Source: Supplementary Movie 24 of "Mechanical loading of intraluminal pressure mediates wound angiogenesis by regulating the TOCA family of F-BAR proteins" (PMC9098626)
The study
The authors film growing and injured blood vessels in living zebrafish, and vessel sprouts in a microfluidic chip, to study how mechanical forces and the actin machinery of endothelial cells relate to vessel elongation.

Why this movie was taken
It tests the role of the Arp2/3 complex, which nucleates actin filaments, in normal development, without injury. Tg(fli1a:lifeact-mCherry);(fli1a:Myr-EGFP) embryos at 24 hours post fertilization were treated with vehicle (left panel) or 200 µM CK-666, an Arp2/3 inhibitor (right panel), starting just before imaging. The panel order is taken from the matching supplementary figure; the frames carry no treatment labels. The vessels filmed are intersegmental vessels (ISVs) of the trunk, side view, anterior to the left. Lifeact-mCherry marks actin filaments and Myr-EGFP marks membrane, both in endothelial cells. The movie shows one channel in grey, probably Lifeact-mCherry, but this is not labelled. Confocal z-projections, every 10 min; printed clock 0 to 3 h. The yellow scale bar's length is not given in the text available.

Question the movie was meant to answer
Does inhibiting the Arp2/3 complex affect endothelial actin, cell protrusions or ISV growth, and if so, how?

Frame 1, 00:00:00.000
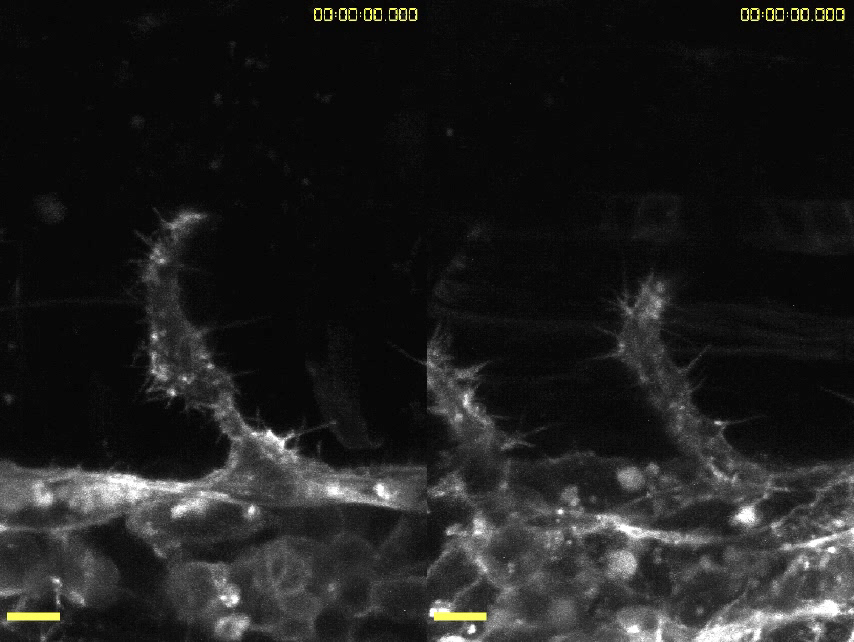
Endothelial cells are building intersegmental vessels here by migrating dorsally out of the dorsal aorta, the bright band along the bottom in the vehicle embryo. In zebrafish, VEGF signalling selects a tip cell that leads between the somites while stalk cells follow, still joined to the aorta. Actin powers this advance: linear, bundled filaments, made largely by formins and Ena/VASP proteins, support filopodia, whereas Arp2/3 nucleates branches on existing filaments and typically builds broader, lamellipodium-like protrusions. CK-666 holds Arp2/3 inactive, so the experiment asks whether the sprout needs branched actin to protrude and elongate, or can manage with other nucleators.

Both embryos are in mid-sprouting, with the drug only just added, so this is close to a baseline. Each sprout bristles with fine filopodia along its shaft as well as its tip, and the signal, probably Lifeact, is concentrated at the leading end and in cortical spots. The vehicle sprout has a hooked, bright tip, a narrow neck and a broad base on the aorta that carries its own long filopodia. The CK-666 sprout is shorter and ends in a cluster of spikes, and a neighbour lies at its anterior side. Because the starting lengths differ, later growth should be judged against each sprout's own start.

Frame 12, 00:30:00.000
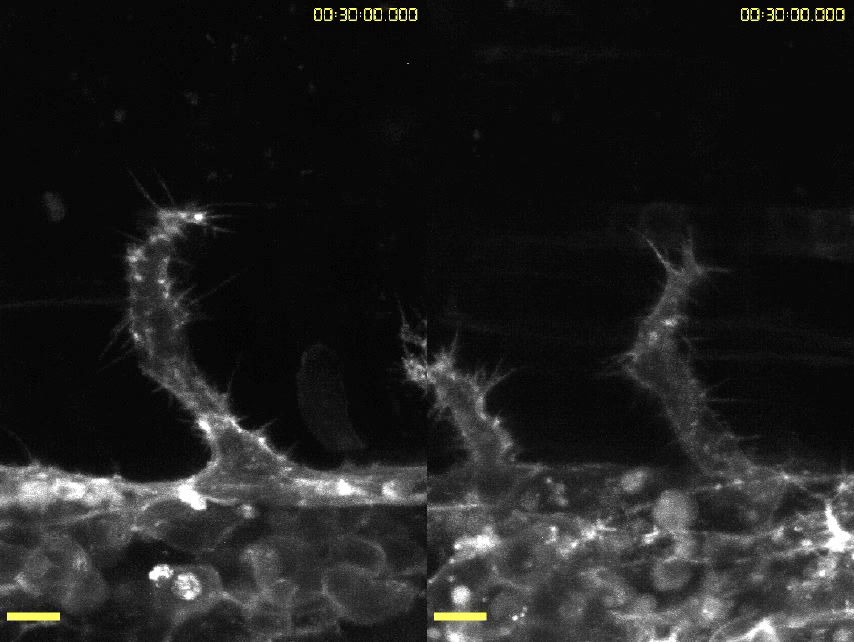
Half an hour of Arp2/3 inhibition has not stopped the endothelial cells from protruding. The CK-666 sprout has bent its tip posteriorly and edged dorsally, and it now ends in a few long, splayed filopodia, while its shaft and its anterior neighbour still carry filopodia. These bundles probably draw on formins and Ena/VASP, although incomplete inhibition is also possible. The vehicle tip has gained little dorsal height, but it is not idle: measured from its own base it reaches posteriorly by about half a scale bar, much as the treated tip does, and it extends long filopodia. The vehicle embryo slides anteriorly in the field, which hides this advance.

The clearest actin change is at the vehicle sprout's base. By 10 min, the basal cell gathers a broad, bright, spiky cap where the shaft meets it. By 20 min the cap is gone, leaving bright spots beside a wider neck. This may be a junction-based lamellipodium: in other zebrafish vessels such actin protrusions arise at cell junctions and let endothelial cells move over one another (PMC6119192), and in cultured sprouts CK-666 blocks a related junctional protrusion (PMC5738342). Contraction there is an alternative. The CK-666 sprout shows no comparable cap, but one event cannot establish a drug effect.

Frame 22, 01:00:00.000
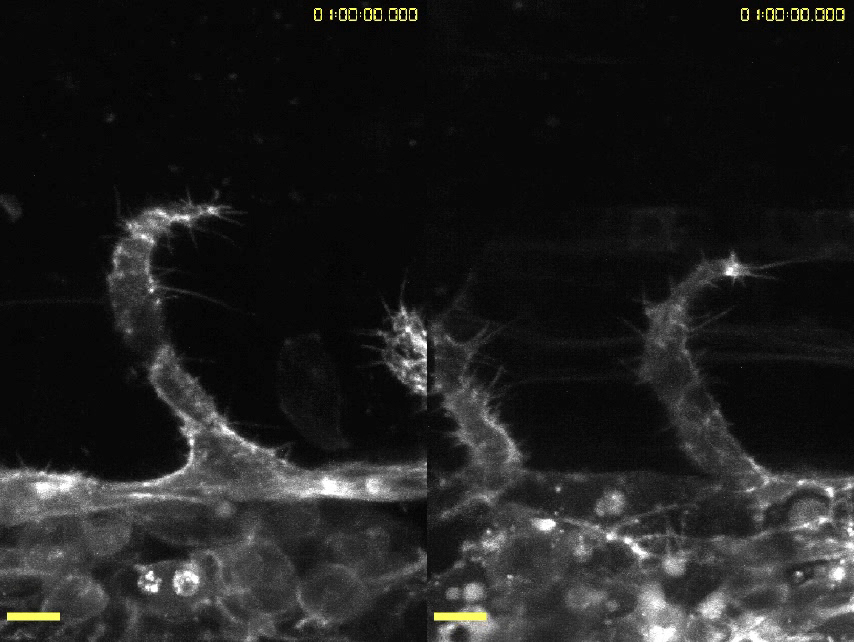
The endothelial cells in both embryos are now steering posteriorly more than climbing. Each tip has arched over at nearly constant dorsal height, probably following the chevron-shaped somite boundary. The CK-666 tip cell has replaced its splayed spikes with a slender arm ending in a bright actin focus and a long posterior filopodium. Its anterior neighbour raises a forked, filopodia-bearing extension dorsally, although its tip lies at the edge of the field, so its true gain is uncertain. Under the drug, then, cells can still concentrate actin, turn and advance, probably using linear filaments.

In the vehicle sprout, the follower appears to climb the shaft: by 40 min a brighter front has passed the neck, and by 60 min it meets the dimmer leading segment about halfway up. This strengthens the idea that the earlier basal cap belonged to an advancing follower, although cell borders are not separately marked and a shrinking rear of the leading cell could look similar.

At the posterior edge of the vehicle field, another sprout comes into view as the embryo slides anteriorly. It spreads a broad, mesh-like actin front fringed with filopodia, as expected of branched actin. The CK-666 tips look more slender, but the sample is too small to attribute that to Arp2/3.

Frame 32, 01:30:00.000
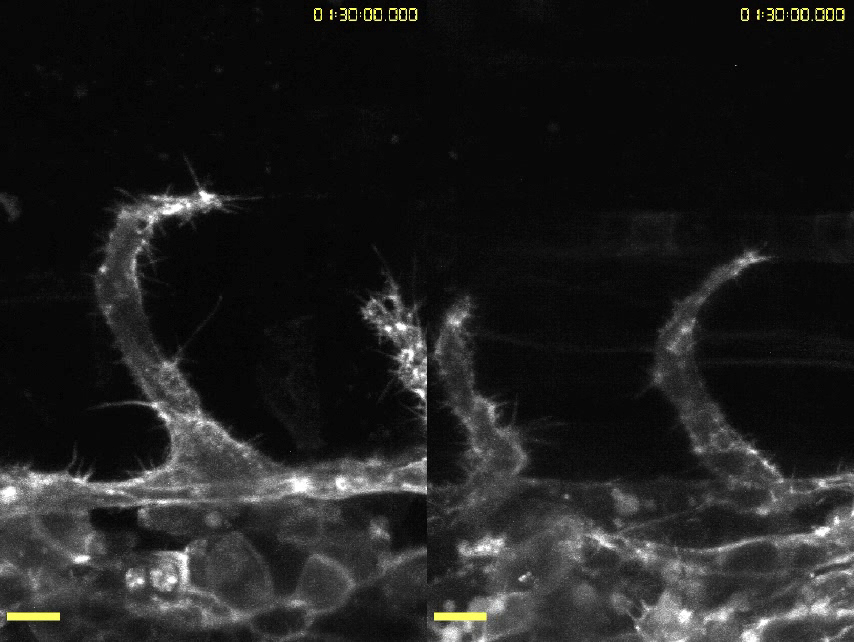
The CK-666 endothelial cells still move forward, but the main sprout's protrusions are becoming sparser. Its tip advances a little posteriorly and dorsally, drawing its arm into a thin taper. Meanwhile its bright actin focus fades, its long leading filopodium is lost, and the shaft's filopodia thin out sharply, especially between 1:00 and 1:30. The anterior neighbour is different: it first spreads a forked tip, then resolves it into one narrow, blunt end that lies about half a scale bar farther dorsally, and it keeps its filopodia. Weaker branching could limit the filaments available to renew protrusions, though ordinary filopodial turnover or a shift in depth could look similar, and the neighbour shows that the loss is not uniform.

The vehicle tip also advances posteriorly by nearly half a scale bar relative to its base, keeps its arm rich in actin and renews its filopodia, with a dorsal tuft by 80 min. Long filopodia also grow from its lower shaft and neck by 90 min. The neighbouring mesh-like front remodels into an elongated lobe, still fringed with filopodia.

The supposed follower front in the vehicle shaft no longer climbs and stays about halfway up, so it may be a stable cell overlap.

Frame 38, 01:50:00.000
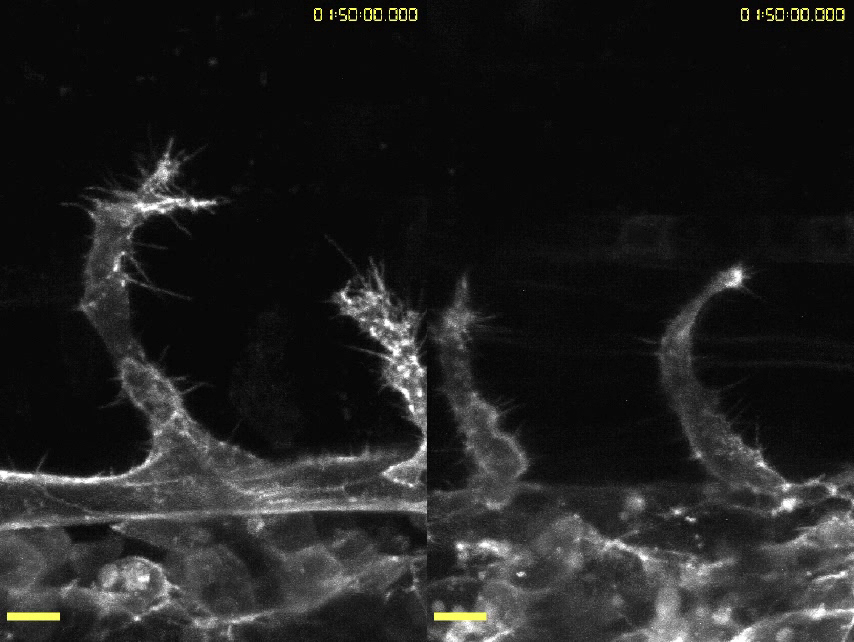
The vehicle tip cell opens a second, dorsal front. A crown of filopodia rises along its arm by 1:40, and by 1:50 one part has become an actin-rich, spiky dorsal branch while the posterior arm persists as a thin process. The cell is probably testing two routes; Arp2/3 branching could supply the broader core from which formin-built filopodia radiate. The neighbouring mesh-like front reaches slightly farther dorsally; its apparent anterior shift only follows the embryo's slide.

The CK-666 tip instead loses ground. It reaches its highest point with a small forked end at 1:40, then pulls back by 1:50 into a blunt, bright actin focus, about 0.4 scale bar lower even after allowing for the ventral drift of the surrounding tissue. Without enough branched actin to stabilise new protrusions, contraction may win, though ordinary pausing is possible. The focus has returned, but shaft filopodia remain few and short. Its neighbour gains mainly a narrow apical spike.

Below the vehicle sprout, the aorta changes abruptly. Until 1:30 it was a narrow band packed with bright, rounded bodies, probably blood cells. At 1:40 it has opened, with some bodies remaining, and by 1:50 it is a wider, clear tube with sharp walls and lengthwise actin lines, probably elongated cell borders or cables. Lumen opening with the onset of flow would explain both changes together, although flow is not seen and a depth shift could contribute.

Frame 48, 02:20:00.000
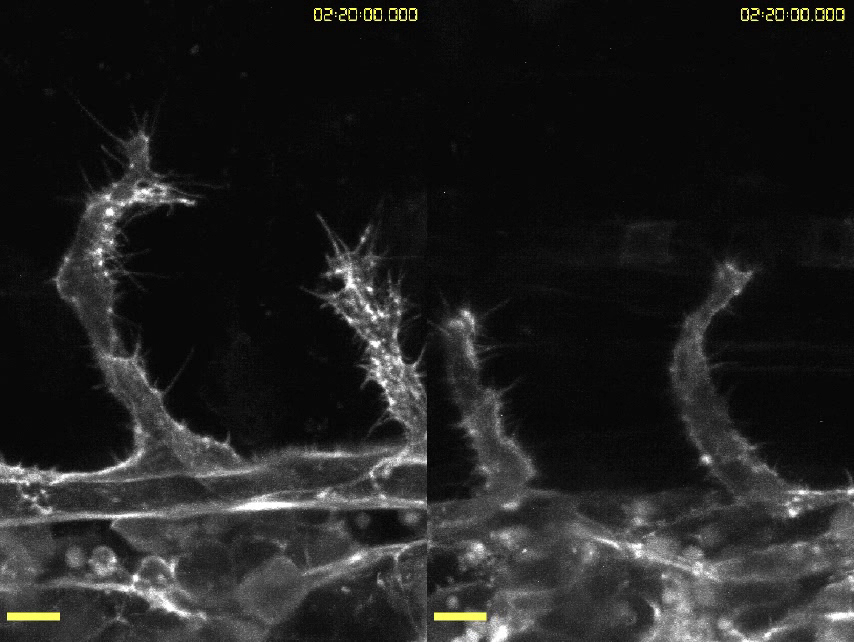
The vehicle tip cell is consolidating its dorsal route: the spiky branch rises a little by 2:00, becomes a compact knob on a narrow neck and, by 2:20, sends out long splayed filopodia. Its posterior arm persists, so neither route has been abandoned. Actin foci and short filopodia multiply along the posterior face of the upper shaft, probably sites of renewed polymerisation. The neighbouring mesh-like sprout also climbs, its front splitting into several filopodia-tipped points. The presumed follower boundary stays about halfway up, which favours a stable overlap.

The CK-666 endothelial cells keep remodelling without net advance. The main tip's actin focus dims by 2:10, then the end widens into a small, short-spiked fork by 2:20 that recovers part of the height lost by 1:50. The neighbour does begin to convert a protrusion into cell body: by 2:00 its thin apical spike has thickened into a blunt column. It then sinks back, ending about 0.4 scale bar lower by 2:20 with an actin-rich, filopodia-bearing end. Both sprouts still start protrusions but do not hold the ground gained, consistent with poor stabilisation without branched actin. Ordinary pausing or slower development of this embryo remain alternatives.

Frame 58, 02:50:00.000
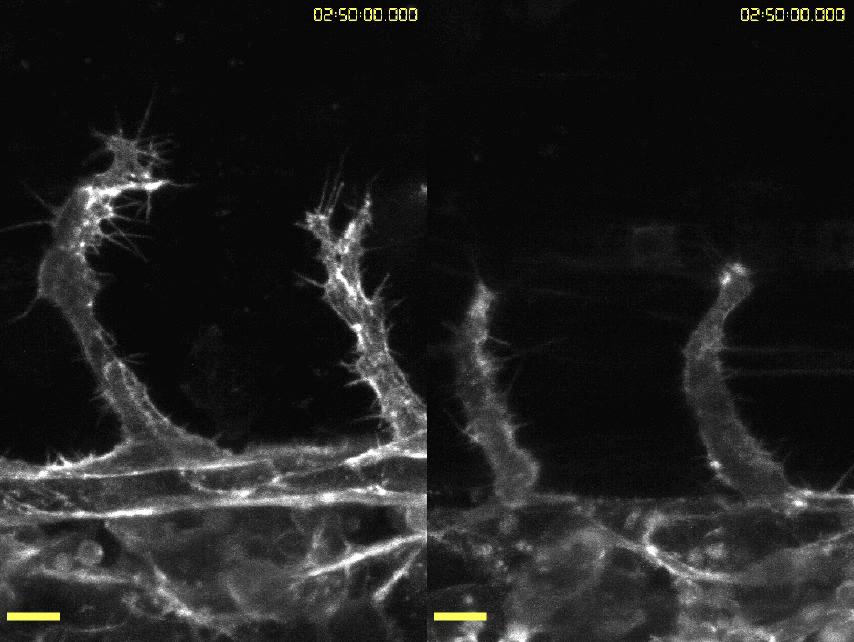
The CK-666 endothelial cells can still elongate a sprout: the anterior neighbour narrows to a pointed, actin-rich tip and climbs steadily through 2:50, by about half a scale bar, keeping filopodia along its shaft. Much of this regains the height it lost by 2:20, so its setback was reversible. Formin-built filaments, or residual Arp2/3 activity, may be enough for slow growth. Incomplete inhibition is plausible, since mammalian Arp2/3 complexes containing the ArpC1B subunit resist CK-666 (PMC11316031). The main CK-666 tip instead folds its fork into a blunt end with a renewed actin focus, dips ventrally by 2:40 and recovers by 2:50, with no net dorsal gain.

The vehicle tip cell spends this interval broadening its lead. The dorsal branch probes with a slender spike at 2:30, then fills out into a wide, bristling front by 2:50 with little net height gain. This fits branched actin thickening a filopodium-led path. A bright cable lines the posterior arm, so both routes remain. Its neighbour gains height while splitting into two filopodia-tipped prongs above a slimmer shaft, probably another choice between routes.

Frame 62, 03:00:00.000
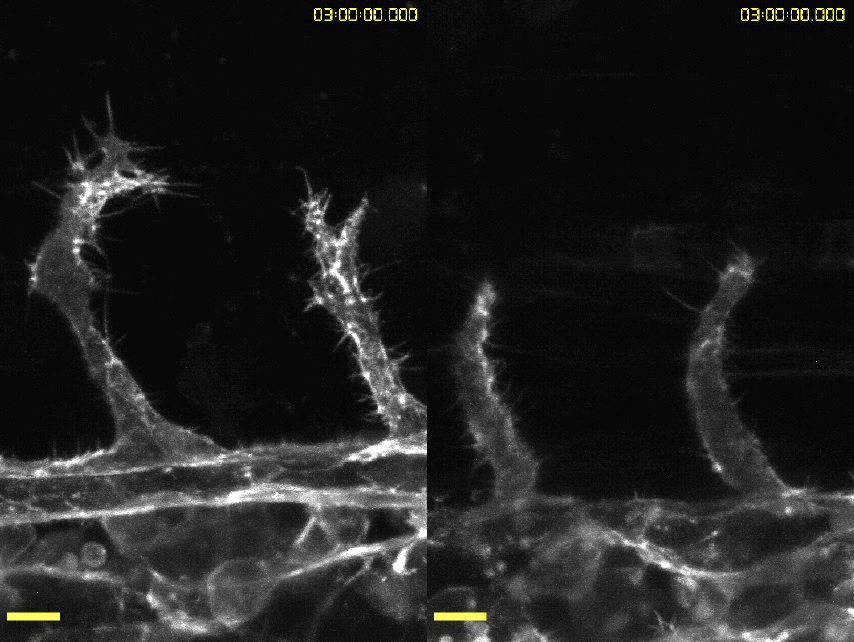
The vehicle tip cell is reorganising actin within its two-route front rather than advancing. The straight cable along its posterior arm breaks into a finer mesh fringed with filopodia, as it also did around 2:20, so this is probably a recurring switch. A gap where the arm meets the dorsal branch widens, and a long filopodium extends dorsally. This suggests bundled filaments giving way to a more branched network, though Lifeact cannot distinguish them. The neighbouring sprout keeps both prongs, so neither cell has visibly settled on one route.

The CK-666 main tip spreads its compact focus into a small, short-spiked end with a slight dorsal gain at most, which only returns it to the height it reached at 1:40. A thin filopodium projects from its anterior side. Its neighbour keeps an actin-rich point but pauses.

By three hours, the treated cells still make filopodia, concentrate actin and elongate modestly, so full Arp2/3 activity is probably not essential for these. The main treated sprout has carried roughly a third of its first-hour filopodial length since about 1:20, whereas the vehicle tip has kept its own; the treated neighbour shows no such fall. The treated sprouts' simpler, narrower fronts fit a role for branched actin in broadening protrusions, but two sprouts per embryo and unequal starting stages leave any growth effect unproven.

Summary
Trunk ISVs grow as endothelial tip cells lead dorsally from the aorta. Filopodia, usually formin- and Ena/VASP-dependent, explore, while Arp2/3-branched actin is thought to broaden protrusions and supply filaments for them. At 0:00 both embryos carried filopodia-rich sprouts. By 1:00 both main tips had arched posteriorly, and the treated one ended in a bright actin focus. By 1:50 the vehicle tip had opened a dorsal branch while keeping its posterior arm; by 3:00 the two routes formed a broad, filopodia-fringed front, and its posterior neighbour had climbed and forked.

The vehicle embryo slides anteriorly and dorsally, and the treated tissue drifts ventrally. Relative to nearby tissue, the treated main tip climbs about 0.9 scale bar by 1:40, pulls back about 0.4 bar by 1:50, wavers, and by 3:00 is only back at its 1:40 height. Its filopodia thin sharply after about 1:10. The treated neighbour lengthens by 1:40, loses height by 2:20 and regains it by 2:50.

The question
The movie answers this partly. CK-666-treated cells still polymerise actin, make filopodia and elongate, so full Arp2/3 activity is probably not essential for these. Protrusions differ more clearly: vehicle fronts become broad, mesh-like and branched, whereas treated fronts stay narrow. The treated main sprout's filopodial length falls to about a third of its first-hour level, while the vehicle's holds; the treated neighbour shows no such fall. This suggests that Arp2/3 supports protrusion breadth and perhaps abundance. In fibroblasts, by contrast, losing Arp3 abolishes lamellipodia but leaves numerous filopodia (PMC7882613).

Reduced growth is suggested but not established. Over three hours the main sprouts gain similar height, about one scale bar, but the vehicle gains most of it after 1:00 and the treated sprout almost all before 1:40. After 1:00 the vehicle neighbour climbs about 1.7 bars and the treated neighbour about 1.1. A late drug effect would fit. However, an ISV in another movie of this study (Supplementary Movie 23) also stays near one height for over an hour before climbing fast, so pausing alone is weak evidence. Starting stages differ, few sprouts are shown, and inhibition is not verified.

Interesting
The vehicle tip keeps two routes open from 1:50 to 3:00, and its neighbour also forks. Branched actin may let a tip cell sample several paths before choosing. The forks are clear, but the Arp2/3 link is tentative. Longer imaging with acute CK-666 and washout, plus counts of branches per tip, would test it.

A brighter follower segment appears to climb the vehicle shaft between 0:40 and 1:00, after a transient actin cap at its base at 0:10; its border then stays about halfway up to 3:00. It may be a tip–stalk junction advanced by junction-based lamellipodia, as described in other zebrafish vessels (PMC6119192). I am moderately confident that it is a stable structure, less so that it is a junction. VE-cadherin and nuclear reporters would tell.

The vehicle aorta opens between 1:30 and 1:50: bright, rounded bodies that packed it vanish as it widens into a clear tube with lengthwise actin lines. This is probably lumen opening as flow begins, with moderate confidence because changing depth could contribute. Imaging a lumen tracer, with and without stopping the heartbeat, would separate these explanations.

